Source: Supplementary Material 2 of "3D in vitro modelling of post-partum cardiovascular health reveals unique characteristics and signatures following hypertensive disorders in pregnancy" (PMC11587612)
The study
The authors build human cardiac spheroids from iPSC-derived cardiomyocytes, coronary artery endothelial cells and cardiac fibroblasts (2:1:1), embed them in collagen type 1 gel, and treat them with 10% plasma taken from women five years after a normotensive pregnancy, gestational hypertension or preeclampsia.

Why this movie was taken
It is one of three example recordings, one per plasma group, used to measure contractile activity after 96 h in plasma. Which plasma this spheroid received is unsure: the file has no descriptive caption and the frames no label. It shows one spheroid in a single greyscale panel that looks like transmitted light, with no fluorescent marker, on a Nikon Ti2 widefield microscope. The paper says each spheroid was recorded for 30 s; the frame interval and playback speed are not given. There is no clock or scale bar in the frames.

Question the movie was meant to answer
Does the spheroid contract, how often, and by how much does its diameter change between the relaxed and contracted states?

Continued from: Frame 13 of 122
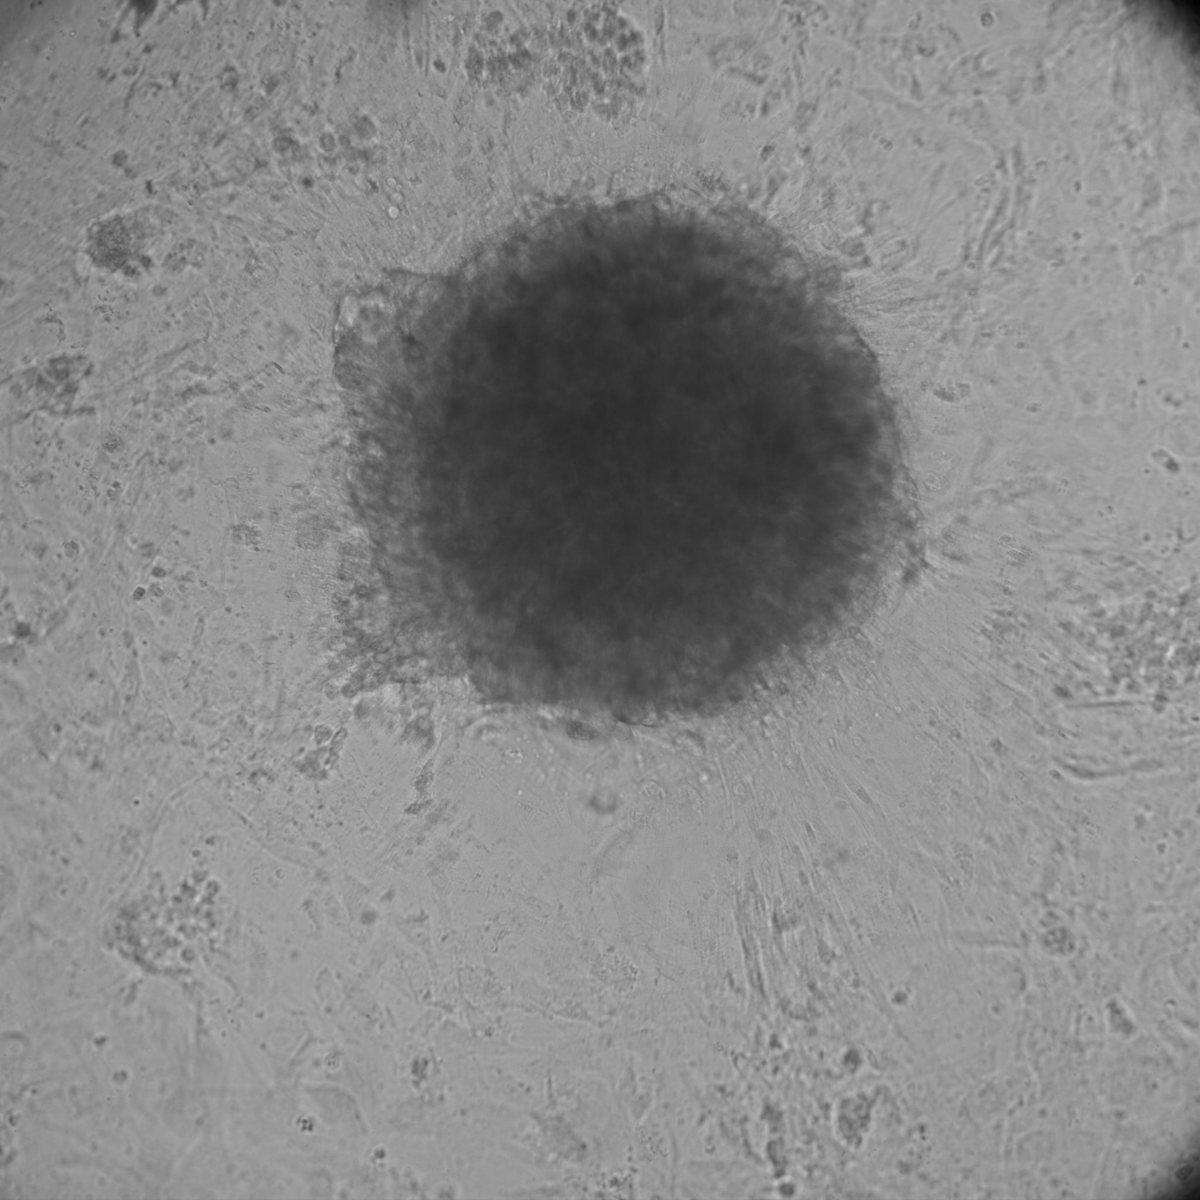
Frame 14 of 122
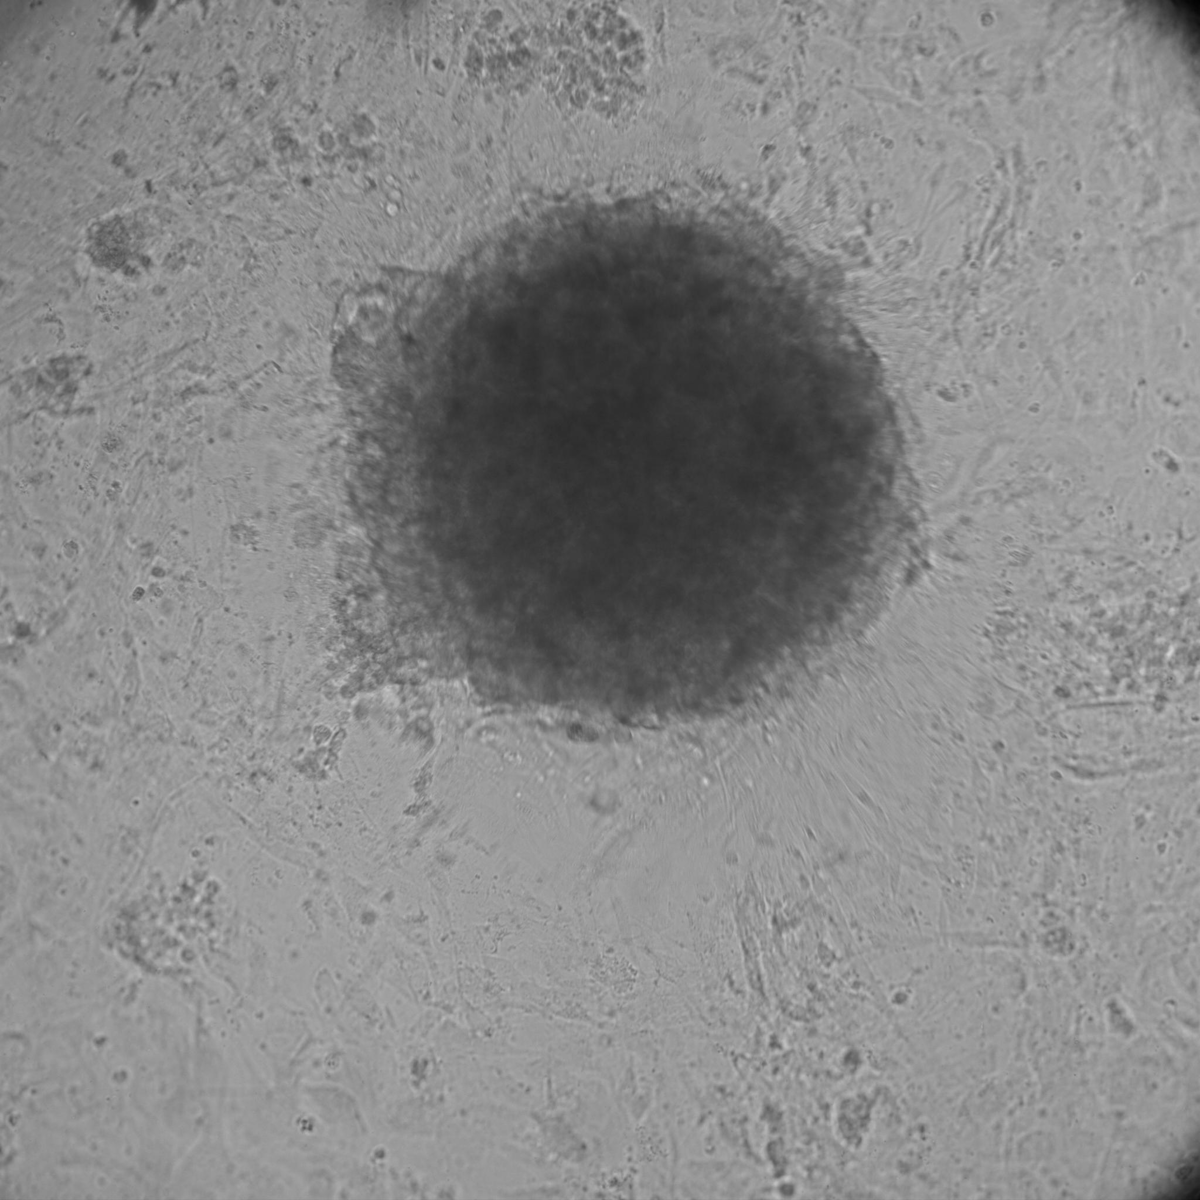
The cardiomyocytes are relaxing from the second beat. Averaged over the exposure, the spheroid's borders have edged outward by less than half a percent of its diameter since frame 13. Small cells just outside shift outward too, while distant ones stay put, consistent with elastic recoil and not drift. The whole upstroke and peak seem to have fallen in frame 13, so its average includes resting tissue; the present exposure covers much of the way back out. That is why the two averages differ so little.

Rim cells are still streaked, most clearly along the lower border and the flank away from the loose rim, and the streaks extend into the neighbouring matrix. The recoil is therefore under way during this exposure, presumably as calcium is cleared and cross-bridges detach. Frame 6 captured a later stage of the first recoil. The smaller recovery here reflects when the frame fell within the beat, so it is not evidence that relaxation has slowed.

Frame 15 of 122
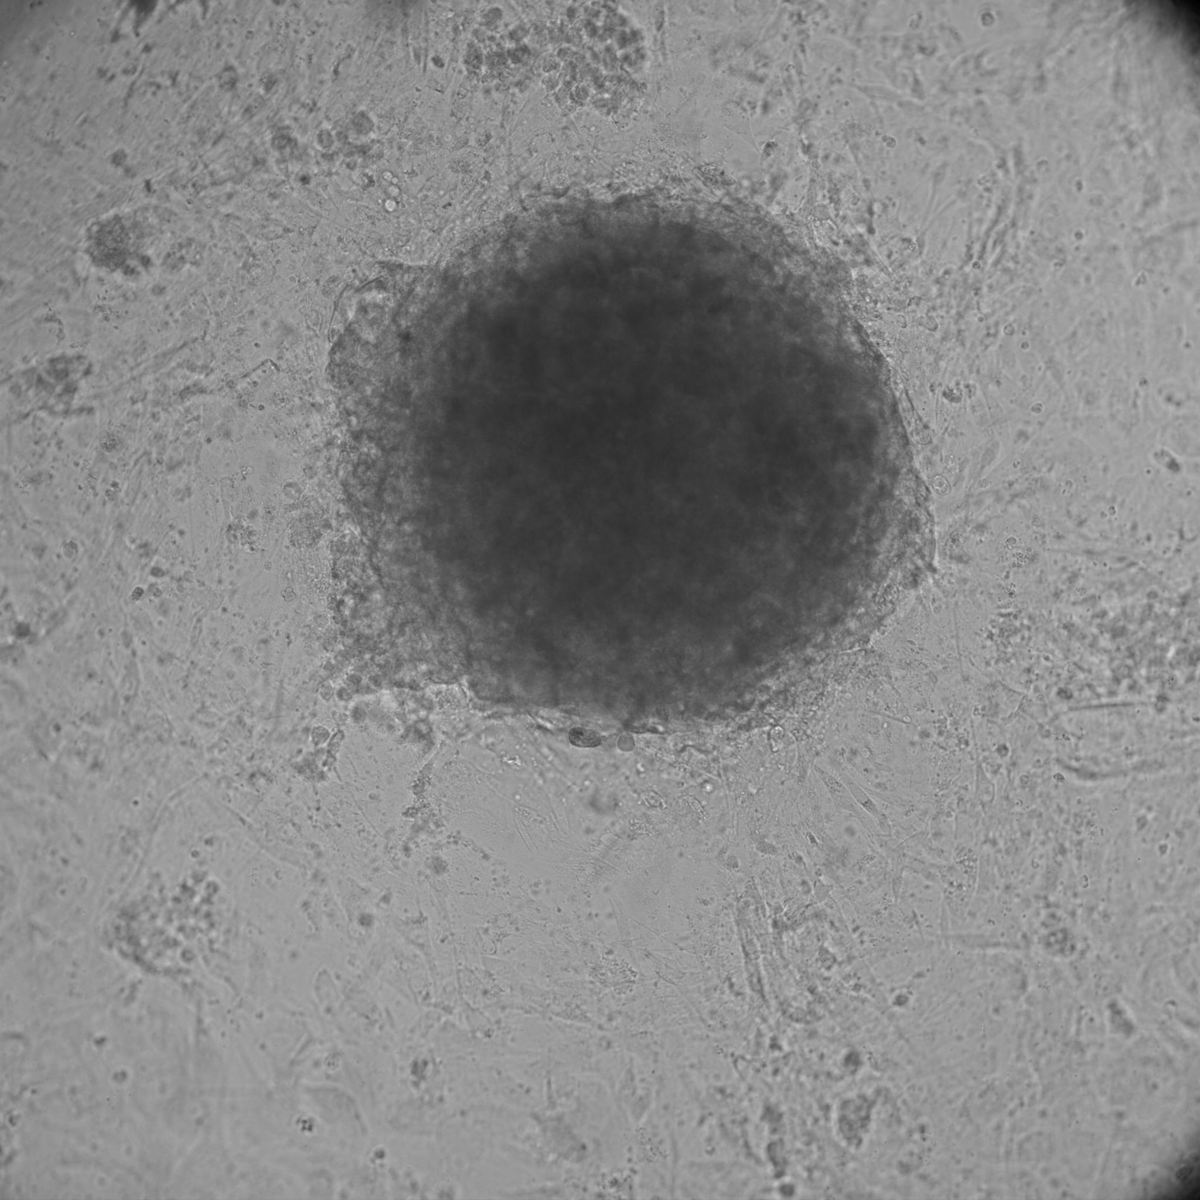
The cardiomyocytes have largely finished relaxing from the second beat. The spheroid's opposite flanks and lower border move outward, widening the mass by about 1.5% since frame 14 and bringing it to within about 0.3% of its resting diameter. Rim cells and adjacent matrix are sharp again, including on the flank away from the loose rim, so little movement remained during this exposure.

Cells along the lower border return outward with the muscle while distant ones stay put, as expected if strained tissue and collagen spring back once cross-bridges detach. Cytosolic calcium has presumably fallen, though only its mechanical result is visible.

The large recovery supports the view that frame 14 caught relaxation in progress. Visible motion again spans about three frames (13–15), much like the first beat, with no sign of slowed relaxation at this sampling. A quiet diastole should follow.

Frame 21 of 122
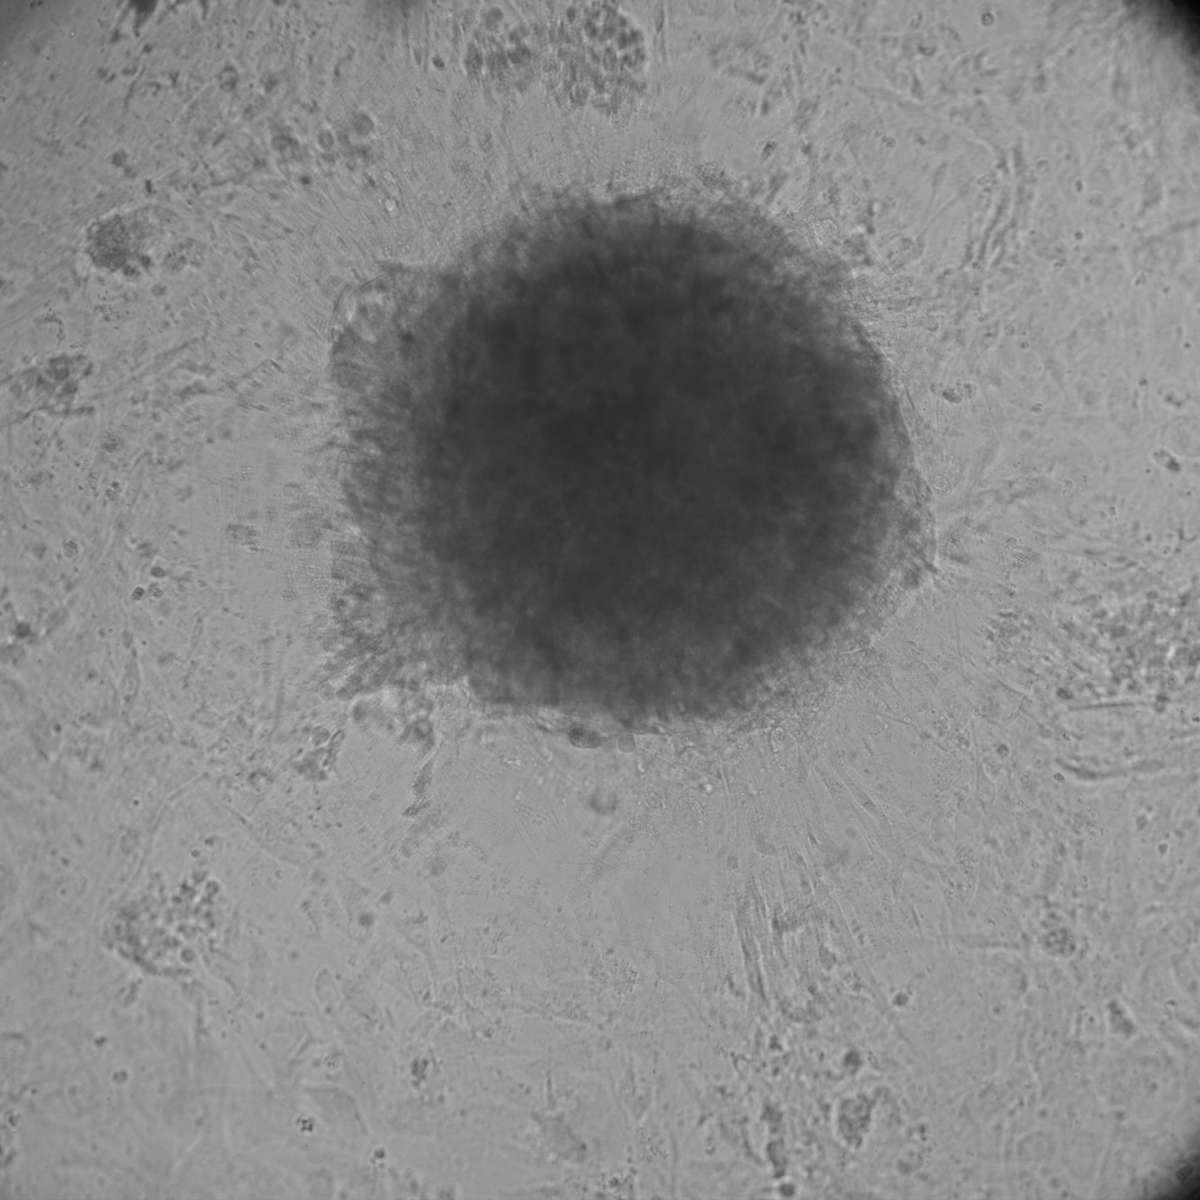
The cardiomyocytes have probably begun a third beat. After the frame 15 recoil, the borders and rim cells creep outward by only about 0.3% of the diameter through frame 20, so relaxation ran to completion and a true diastole followed. In frame 21 the rim cells smear into radial streaks around most of the circumference while the outline has barely moved inward, closely matching the onset seen in frame 4. The exposure probably caught the earliest shortening, as calcium release engages cross-bridges through the coupled tissue. The small displacement therefore says nothing yet about this beat's strength.

Frames 4 and 21 sit at a similar phase two beats apart, 17 frames in all, so the mean interval is about 8.5 frames. If 122 frames span 30 s, that is roughly 2.1 s, or 29 beats per minute. Both intervals agree within sampling error, suggesting one fairly steady pacemaker rhythm, though two intervals are few.

Cells and matrix well beyond the rim streak too, while more distant cells stay sharp, so the gel is again being loaded.

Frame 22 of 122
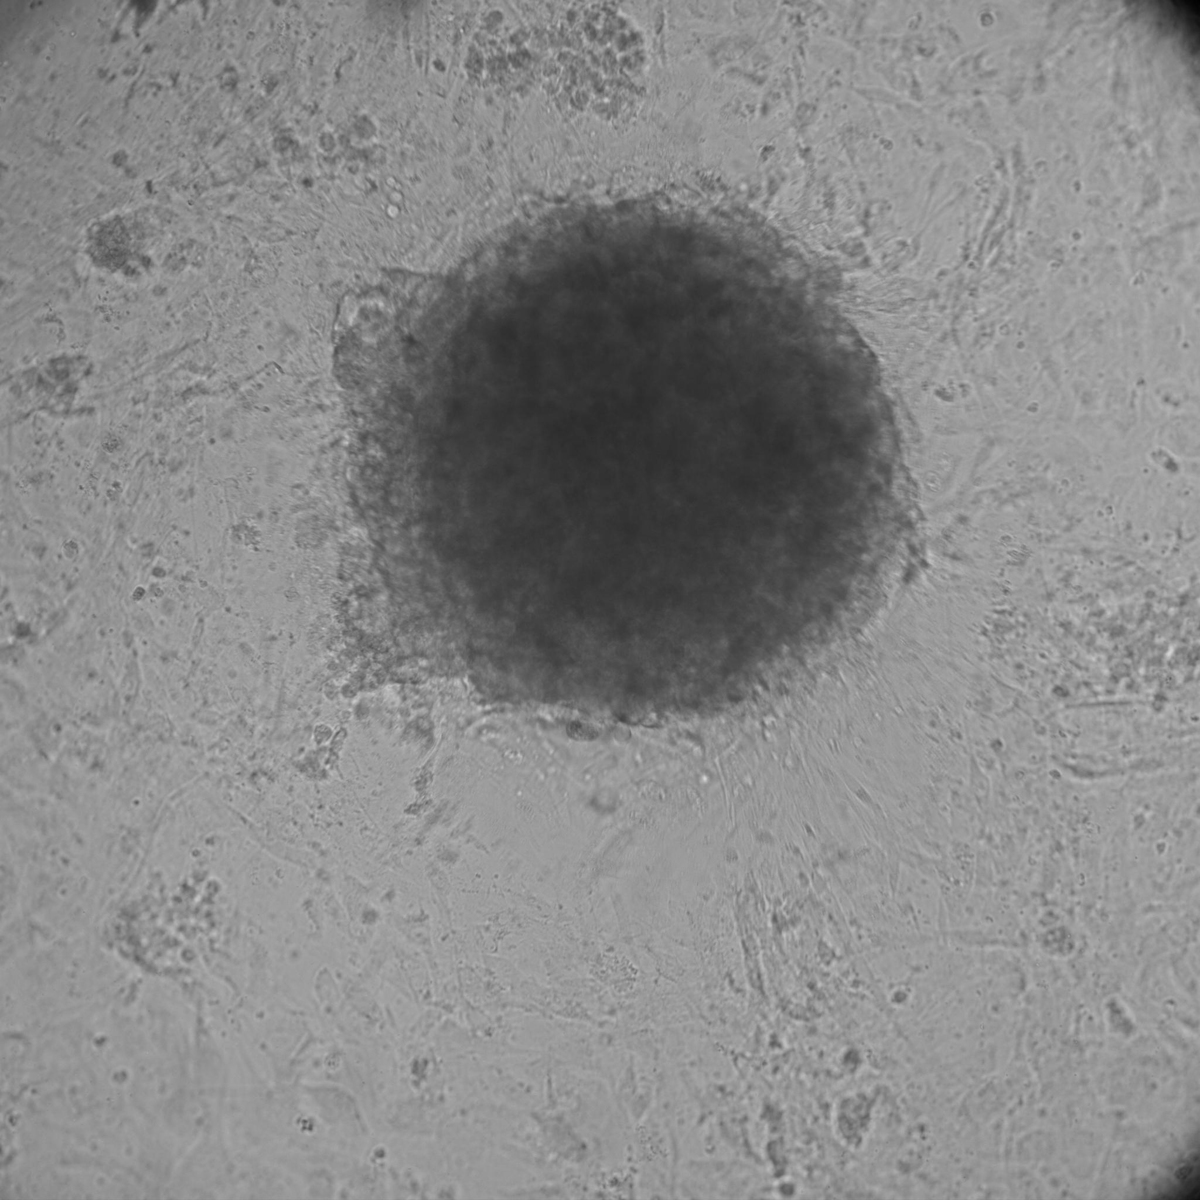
The cardiomyocytes have carried the third beat into systole, confirming that the streaks in frame 21 were the onset of shortening. The spheroid's flanks and lower border move inward together, narrowing the mass by roughly 2–3% since that frame. Small cells along the lower border are drawn in with it while distant ones stay put, so the muscle is again loading its attached gel and not drifting.

Cells on the loose flank have sharpened, whereas the opposite flank and nearby matrix remain streaked. The same asymmetry appeared in frame 5, so one side probably moves later, faster or farther on each beat. A short conduction delay, uneven muscle content or different gel attachment could each explain this, and a still exposure cannot tell late shortening from early recoil.

Frames 5 and 22 match in phase 17 frames apart, supporting the steady rhythm of about 8.5 frames per beat. The shortening is similar too, giving no sign of weakening, though peak contraction may fall between frames.

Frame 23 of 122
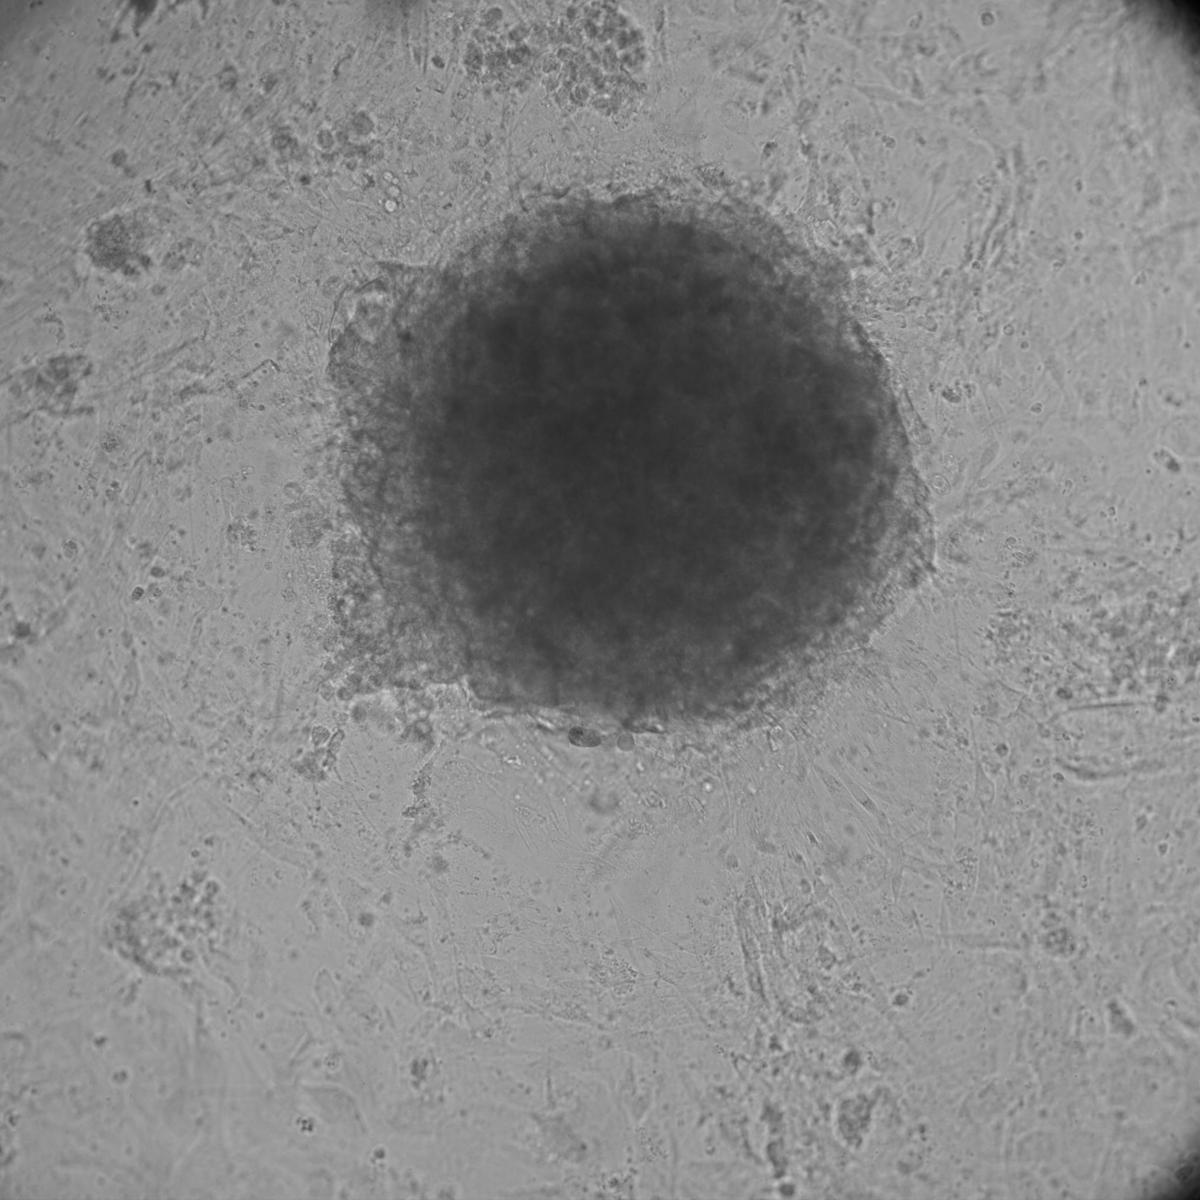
The cardiomyocytes are now relaxing from the third beat, and the spheroid re-lengthens: both flanks and the lower border move outward, widening the mass by roughly 2–3% and cancelling most of the narrowing at frame 22. The small oval cell attached beneath the lower border travels out with it while distant clusters stay put, again fitting elastic recoil of tissue and gel as calcium is cleared and cross-bridges detach.

The flank away from the loose rim travels farther than the loose flank over this interval, and faint streaks persist there. Of the explanations offered at frame 22, this favours a larger excursion on that side, perhaps because the loose rim holds less muscle or is held differently by the gel; it does not exclude a timing difference.

Frame 23 repeats the phase of frame 6, 17 frames earlier, with a similar recovery. Rhythm and relaxation therefore look stable across three beats at this sampling, though full diastole still needs a motionless frame.

